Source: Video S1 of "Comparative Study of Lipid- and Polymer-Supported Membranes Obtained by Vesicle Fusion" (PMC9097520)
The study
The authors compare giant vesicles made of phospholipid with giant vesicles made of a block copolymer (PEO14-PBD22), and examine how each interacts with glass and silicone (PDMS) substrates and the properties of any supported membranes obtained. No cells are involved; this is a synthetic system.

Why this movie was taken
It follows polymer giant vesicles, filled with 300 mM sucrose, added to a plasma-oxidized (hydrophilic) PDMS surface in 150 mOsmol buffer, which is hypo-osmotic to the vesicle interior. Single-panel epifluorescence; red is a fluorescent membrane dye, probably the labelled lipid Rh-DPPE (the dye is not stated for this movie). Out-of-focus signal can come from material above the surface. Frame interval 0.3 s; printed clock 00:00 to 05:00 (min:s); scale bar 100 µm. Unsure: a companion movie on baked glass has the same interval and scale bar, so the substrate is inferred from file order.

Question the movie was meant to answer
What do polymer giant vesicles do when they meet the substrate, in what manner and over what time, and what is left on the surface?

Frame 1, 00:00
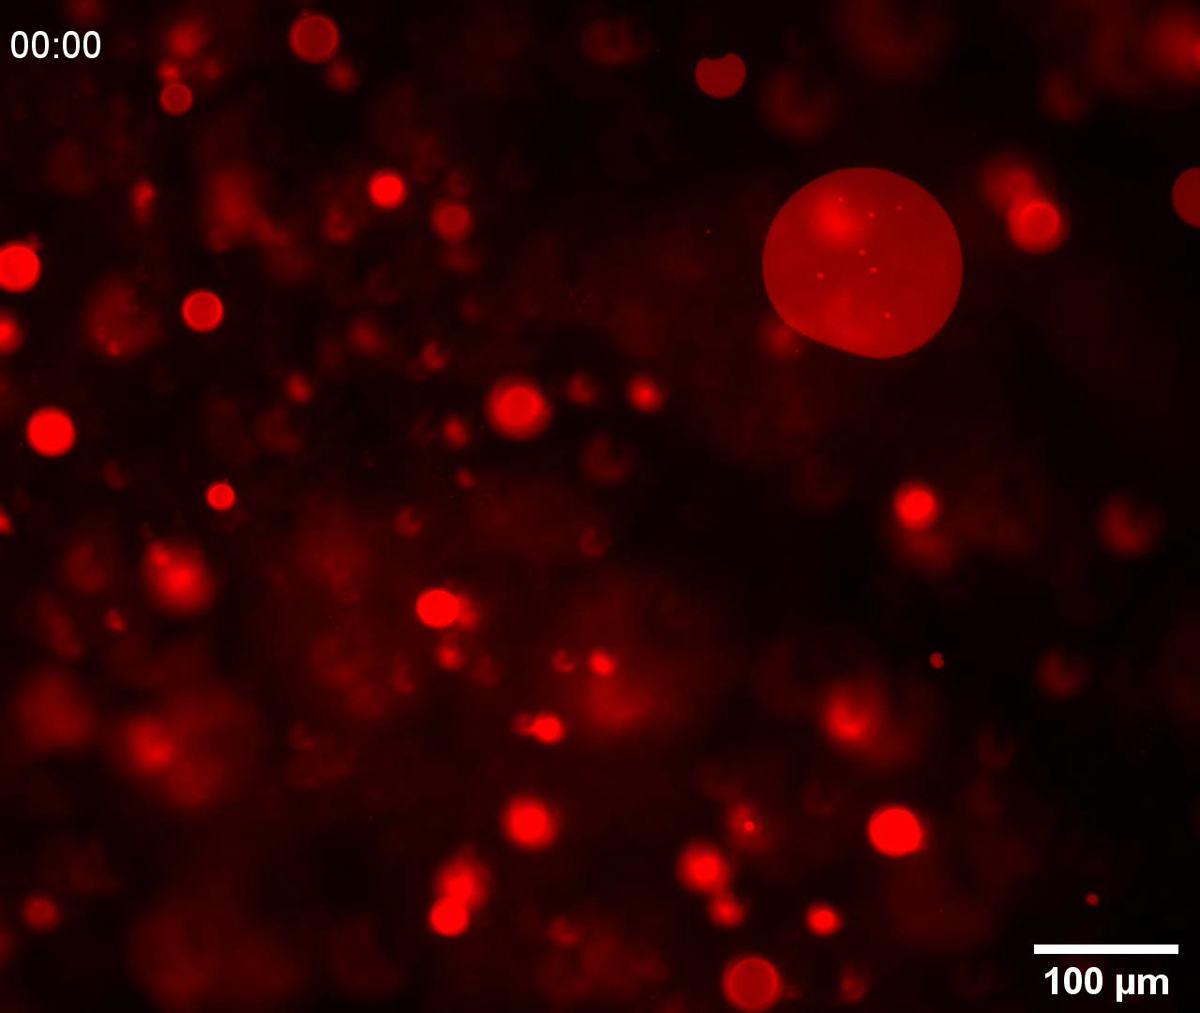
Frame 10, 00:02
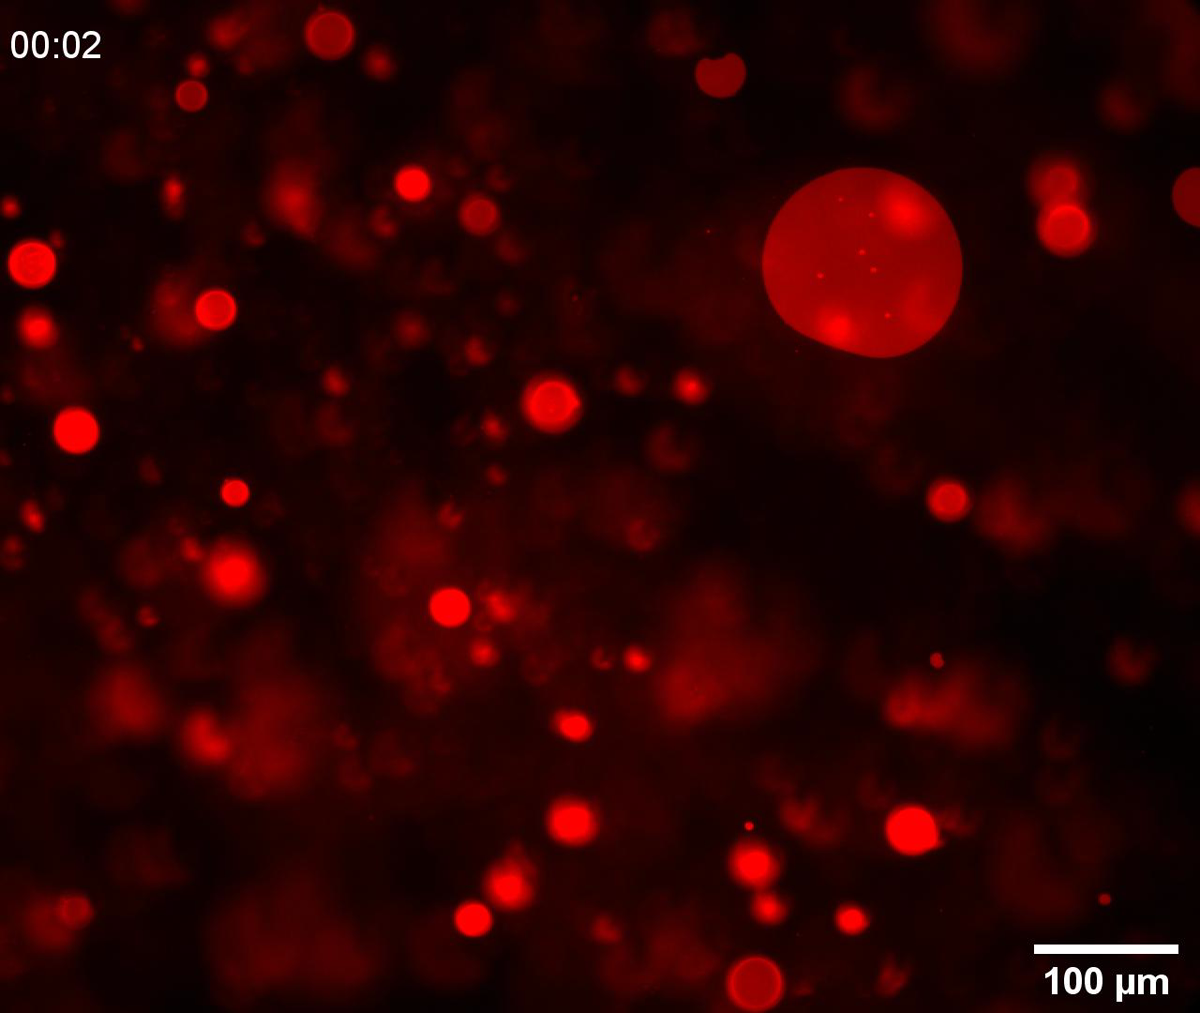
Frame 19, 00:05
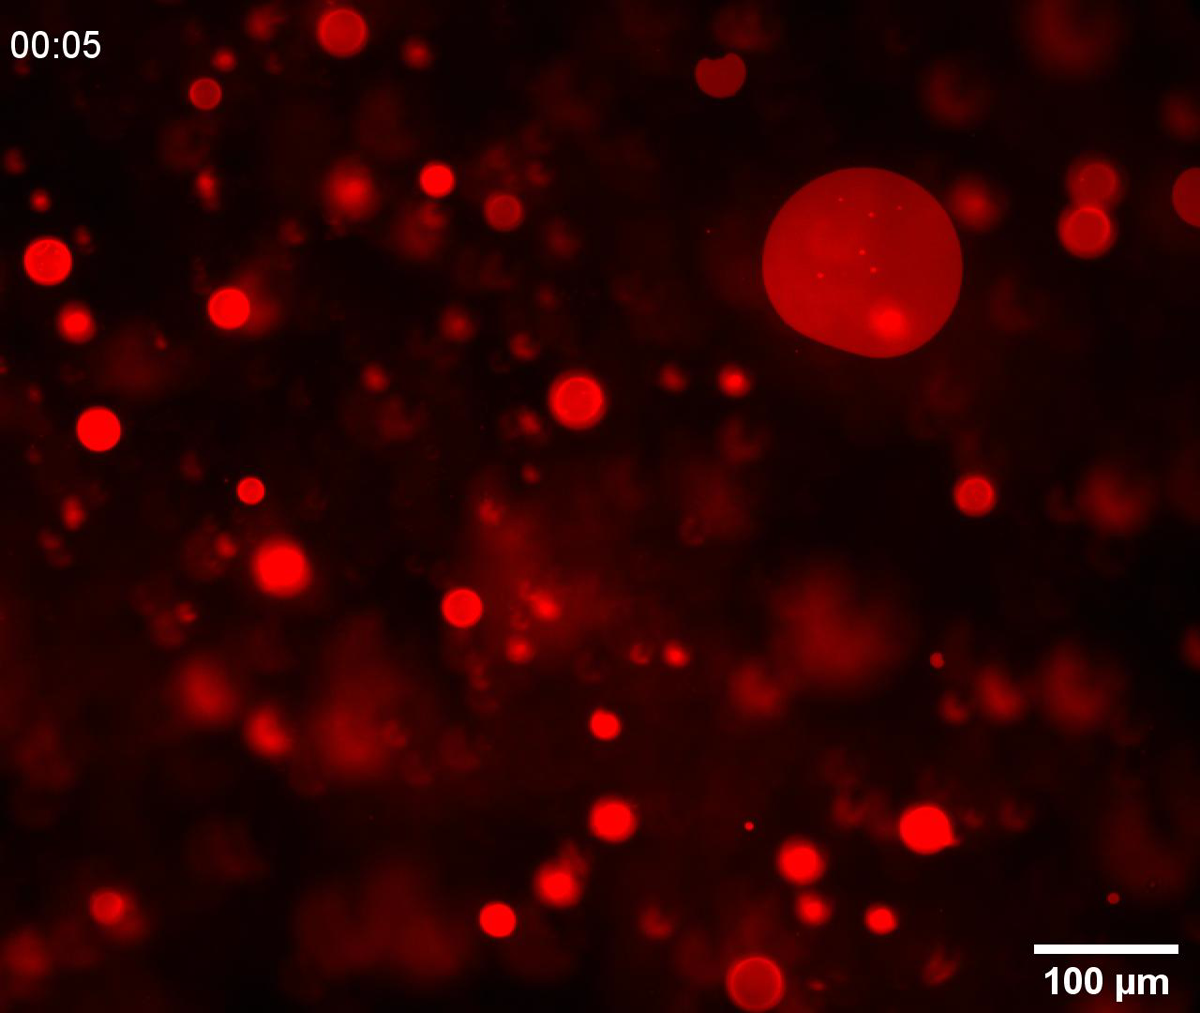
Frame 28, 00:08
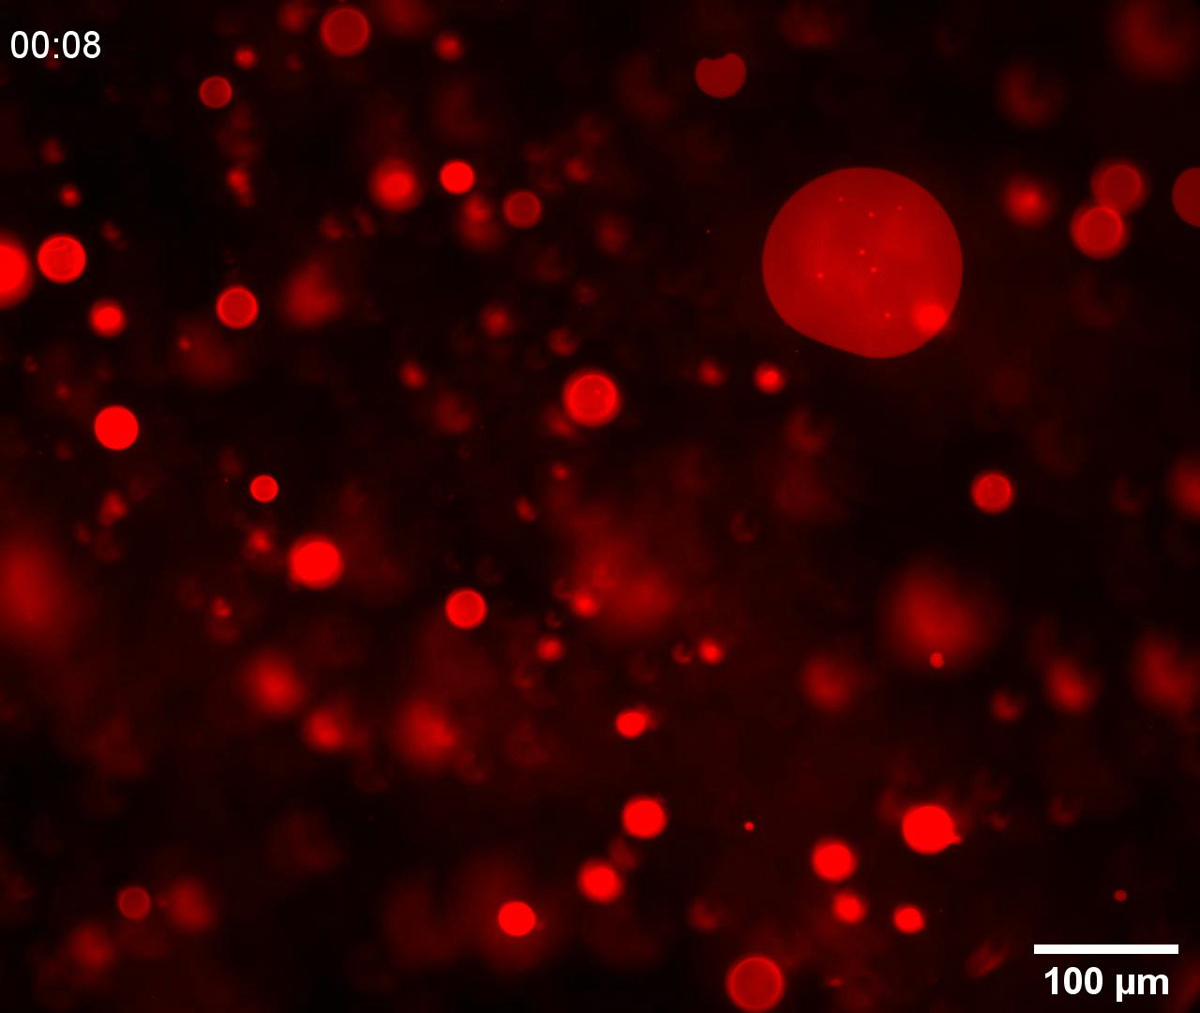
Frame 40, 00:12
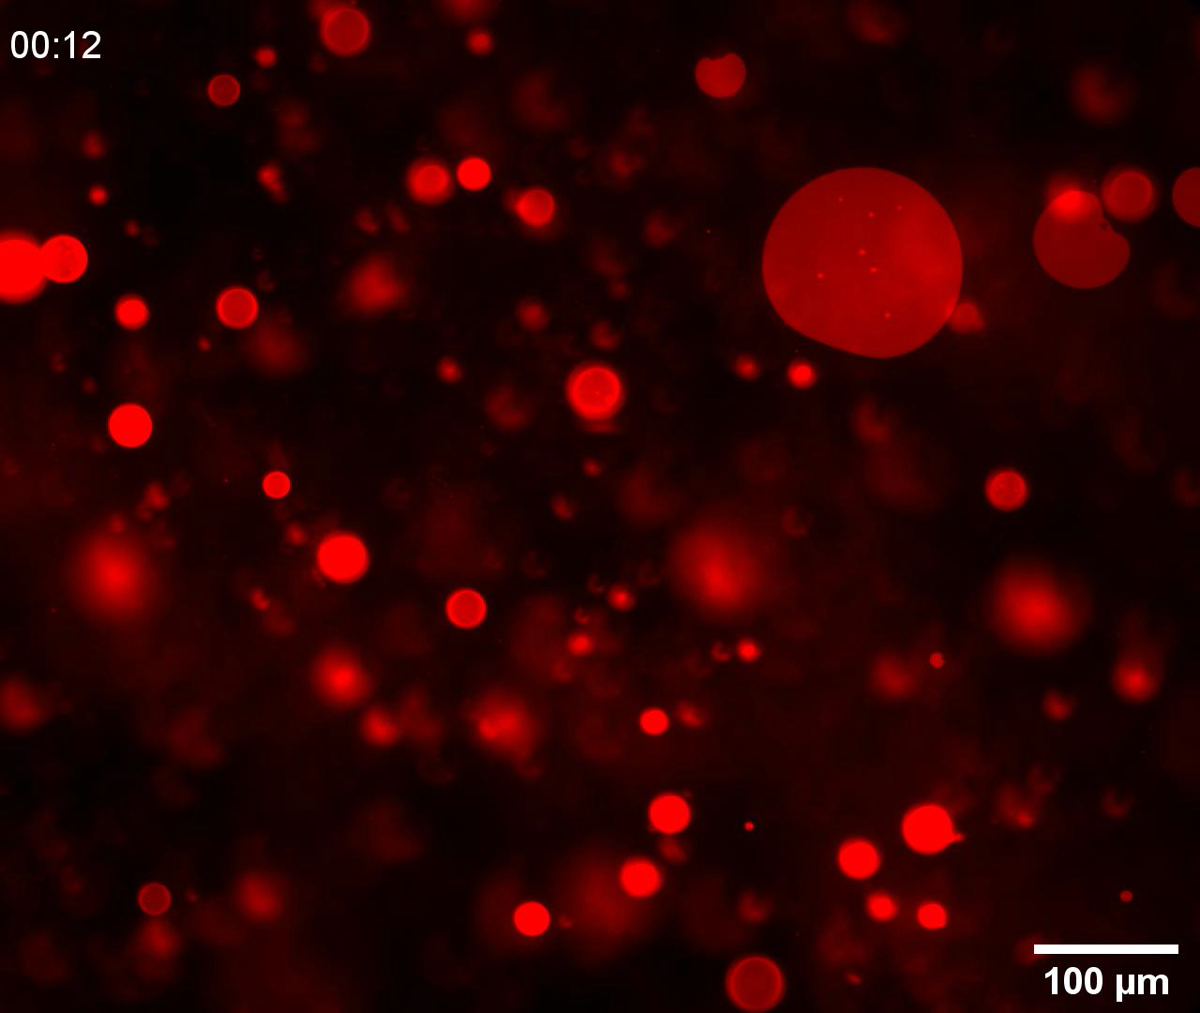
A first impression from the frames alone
Edges on the substrate are frozen while edges lying on another sheet retract. Seen: the notched disc present at the start, and many later patches, keep their concave outlines to 05:00. Crescent-shaped overlaps of the same material shorten or narrow within tens of seconds to two minutes. Established: a free edge of a fluid membrane has line tension that favours straightening. Inference: the polymer membrane can flow, so the persistent notches probably reflect pinning or friction at the PDMS and not a solid-like membrane. The two edge types in one field act as an internal control.

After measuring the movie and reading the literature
Junction folds shrink; flat overlaps can stay
On silicone, three of four bright folds where one burst polymer vesicle met another patch shrank away while two control outlines stayed nearly still, but none of three flat sheet-on-sheet overlaps followed on glass retracted, so edges lying on another sheet do not simply pull back.

The contrast proposed by the first reader, frozen edges on the substrate and retracting edges on another sheet, survives only in part. The decisive test on PDMS, a wide flat overlap of two sheets, could not be run because none was found; nor can crescent layers be counted, since they are near saturation.

Outlines are mostly still. Two of two usable control patches on PDMS and two of two on glass kept their edges mostly within 0.2-0.4 um over minutes, with a few larger single readings where vesicles passed. Only one PDMS notch was measured cleanly; a landed vesicle spoils the other. The notched disc formed at about 8-12 s and was not present at the start.

Three of four bright junction features on PDMS shrink away. One shortened from 57 to about 19 pixels in 43 s; one first thickened, then fell below threshold by 210 s; one narrowed while its material gathered into a vesicle 13 um across. The other two left no visible vesicle, and a fourth feature persisted to the end.

The glass movie speaks against a general rule. None of three flat overlaps followed there retracted. The one measured grew 2.4-fold between 18 and 60 s, then held its curved boundary for four minutes with near-additive brightness, while the patch beneath or above it kept its outline. Two others, judged by eye, widened or stayed. Bright folds on glass shorten into lumps, but at least two were still there at the end.

PDMS edges are not strictly frozen either. Both measurable crescent-owning patches spread, by 2.6-2.9 um and 0.4-1.2 um. Most of the larger shift came while the crescent narrowed, but about 0.5 um came afterwards, and these patches were referenced sooner after fusion than the controls. Uptake of the fold is therefore a possibility and not a finding.

The best reading, at about 0.65, is that the three shrinking crescents are surplus folds or pockets that round up, and not simple free edges. They thus differ from patch outlines in folding as well as in what lies beneath, so the internal control fails. The membrane is fluid by the authors' FRAP. What holds the notches is untested: friction, pinning, adhesion and the authors' edge stabilisation all fit.

The paper reports stable edges and excess membrane, but its text gives no such time course; Figures 2, 4, 6 and the SI figures were not viewed. A PDMS lipid study already describes pinning on the surface and mobility on an underlying layer. This is a modest new case of known behaviour.

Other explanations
A. First reader's account: single free edges on a sheet retract by line tension because substrate pinning is absent. For: C1 and C3 shorten smoothly with no vesicle left. Against: 0 of 3 flat overlaps on glass retract, and the measured one advances and stays curved for 4 min; C2 becomes a vesicle. A PDMS-only version is not excluded. About 0.2.
B. For the static outlines: friction or pinning (about 0.5), against adhesion or the authors' suggestion that PEO hydration or spontaneous curvature stabilises edges (about 0.4). No test here separates them. The small PDMS advances show edges are not absolutely locked.
C. Bleaching, drift or focus: neighbouring sheets keep about their brightness while crescents lose length; drift is small. Under 0.05, though floating vesicles corrupt single time points.
D. Flow-driven detachment: no sweep seen, but a vesicle lies beside C1 at its last stage. About 0.1.

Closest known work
PMC9097520 (source, opened): same patches, stable edges and excess membrane; no kinetics of folds or overlaps in the text. PMC10413950 (opened, passages only): lipid bilayers on plasma-treated PDMS, domains pinned by roughness, GUV patches fused on the surface described as immobile and patches ruptured on a pre-formed lipid layer as more mobile. Same idea of pinning below and mobility on a membrane; differs in concerning lipid domains, not polymer patch edges. Left as new: the time course of 3 shrinking PDMS crescents, 1 measured glass overlap that grows and then stops, and edge creep in 2 crescent-owning patches. PMC5102442 and PMC5214066: search abstracts only, not opened. The giant-vesicle rupture papers cited in the SI were not read, so prior description there is possible.

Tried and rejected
Automatic notch-depth tracking across the field was too contaminated by landed and merging vesicles to count. Normal-profile and radial tracing failed for several patches: not counted. A big-disc sector at -2.5 um, constant from 59 s on, was set aside as a probable neighbour or centring artefact, not proven. Layer counting from crescent brightness was abandoned because of saturation. C1 parent edge advance could not be measured. The same methods do detect visible motion (C2 parent edge, glass overlap area), so near-zero shifts are informative.

